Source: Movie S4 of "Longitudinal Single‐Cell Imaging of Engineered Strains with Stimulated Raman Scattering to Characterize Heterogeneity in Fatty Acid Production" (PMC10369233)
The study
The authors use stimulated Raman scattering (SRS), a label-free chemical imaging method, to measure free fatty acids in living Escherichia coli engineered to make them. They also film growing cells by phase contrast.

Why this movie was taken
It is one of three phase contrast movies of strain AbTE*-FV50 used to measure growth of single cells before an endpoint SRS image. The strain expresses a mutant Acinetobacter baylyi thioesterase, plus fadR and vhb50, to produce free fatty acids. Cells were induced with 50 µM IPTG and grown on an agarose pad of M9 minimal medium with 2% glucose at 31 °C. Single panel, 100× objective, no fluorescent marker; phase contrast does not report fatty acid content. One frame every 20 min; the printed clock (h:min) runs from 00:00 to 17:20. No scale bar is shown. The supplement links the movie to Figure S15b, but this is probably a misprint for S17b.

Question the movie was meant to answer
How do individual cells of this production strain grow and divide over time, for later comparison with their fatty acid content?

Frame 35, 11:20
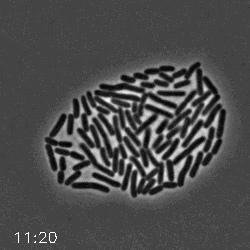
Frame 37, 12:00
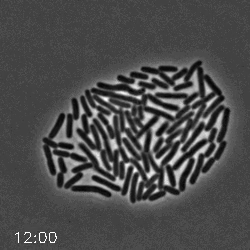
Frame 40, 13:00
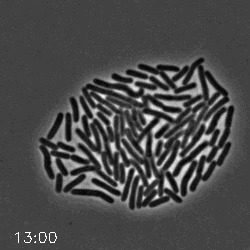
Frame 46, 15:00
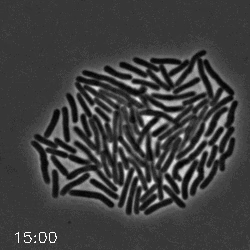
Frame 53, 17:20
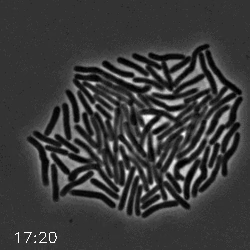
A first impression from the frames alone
Division stops across both lineages hours before elongation does. No clear separation is seen from 13:00 to 17:20, while many edge rods keep lengthening, so most rods end longer than at 11:20. Starved E. coli usually finishes divisions and shrinks (established), so simple carbon exhaustion fits poorly. Both lineages, and both edge and interior cells, stop, which suggests a shared trigger such as low oxygen, accumulated product, or disturbed septum assembly or chromosome segregation (inference). Overlap could hide some central divisions but not those in the flat edge row.

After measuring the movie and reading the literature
Fatty-acid-making bacteria lengthen while dividing less and less
Late in colony growth, six of six traced edge rods of fatty-acid-producing E. coli grew longer without splitting over four hours, though at least one other edge rod did split; the paper plots this lengthening but does not discuss it.

The test that would decide the cause cannot be run here: there is no phase contrast movie of an uninduced, empty-plasmid or inactive-thioesterase colony, and no division or DNA label. What follows about cause is inference.

Bacteria normally hold their length steady by dividing each time they double. In this movie of induced, fatty-acid-producing E. coli that balance weakens late in colony growth. Six of six traced edge rods lengthened by 30-100% between 13:00 and 17:20, and none of the six separated in the sampled frames. I chose these rods because they lay flat and were easy to follow, all along the upper and upper-right edge, so they are not a random sample. The clock is regular and no frame is repeated.

Several results went against the first reader's wording. At least one other edge rod did divide in the window: a waist at about 13:00 became two clearly distinct halves by 15:40. The change is gradual and begins around 9-10 h, and some cells stay short to the end. Growth fades too: the footprint gained 20% over the last four hours but 1.4% over the last forty minutes. Left-side rods were only viewed, and interior segmentation failed, so 'both lineages, edge and interior' is not established.

Both other phase movies of the strain end with long rods by eye, and the paper's plots agree. The wild-type film seems to end with short cells, and long rods occur in the related AbTE* strain from liquid. Neither is a matched control.

I favour a consequence of the engineered, induced fatty acid state (45%). Partial inhibition of fatty acid synthesis impairs late division proteins (PMC5825171), but the same paper says such defects make cells smaller. General expression or plasmid burden is nearly as likely (30%). High and low producers both elongate, and some high producers stay short, so a cell's own store does not predict lengthening. Simple starvation fits poorly with the continued elongation.

The paper already plots the result: Fig. S17d is this colony, and Fig. S17c and Fig. 5c are the other two. The passages I read compare only high and low producers and do not mention lost division. My searches found no report in thioesterase strains, but covered only open papers. Some supplementary figures, listed above, were seen only as captions.

The lengthening is real, seen in three colonies and already plotted; its cause is open. Matched uninduced and inactive-enzyme colonies with labelled FtsZ, FtsN and nucleoids would be the test.

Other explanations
- General expression, antibiotic or plasmid burden, or envelope stress unrelated to fatty acid flux: 30%. Fits an induced-strain effect and the weak link to fatty acid store. Not separable without an empty-plasmid or inactive-enzyme control.
- Pad environment acting on any strain (oxygen, nutrients, confinement, drying): 12%. For: late, gradual, in three colonies. Against: apparently short wild-type cells, long AbTE* rods from liquid; both are unmatched.
- DNA damage (SOS) or light damage: 5%. Against: phase contrast every 20 min with SRS only at the endpoint. SOS untested.
- Simple carbon starvation: 5%. Against: six rods gained 30-100% after 13:00. For: growth is slowing and Fig. 5d shows near-zero rates at 16 h in Movie 2's colony.
- Hidden septa or overlap: 3% for the traced edge rods; open for the interior. Septa without visible constriction cannot be excluded by phase contrast.

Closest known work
- PMC10369233 (opened): the source and nearest match; plots this lengthening for three colonies. What is left as new is only naming it and the rod-level check with its counter-example.
- PMC5825171 (opened, passages): nearest mechanism; perturbed acetyl-CoA or fatty acid synthesis changes E. coli size, and partial inhibition impairs late division proteins. Differs: deletions or inhibitor, generally smaller cells, no thioesterase, no late microcolony lengthening.
- PMC3549993 (search abstract only; reading was refused at the call limit): free fatty acid production harms membranes and viability in a thioesterase strain. Division not checked.
- PMC5061873 (search abstract only): FtsZ-deprived E. coli elongate without dividing. Differs: direct FtsZ depletion.
- PMC5810288 (search abstract only): 2,4-D arrests division. Differs: external chemical.
- PMC5944126 (search abstract only): filamentation on foreign protein expression. Differs: phage protein.

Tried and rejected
- Automatic segmentation to count all cells: fragmented and merged rods; no colony-wide count.
- Movie 2 footprint at frames 47 and 49 failed; ignored.
- Trace G at frame 53 failed.
- Splices or clock gaps: none found.
- Wild-type length from Movie 1: too coarse to measure.
- 'No separation after 13:00': rejected by one right-edge rod.
- 'Both lineages and interior': not counted, dropped.
- Searches for division loss in thioesterase strains: no matching title or opening; open-access papers only.

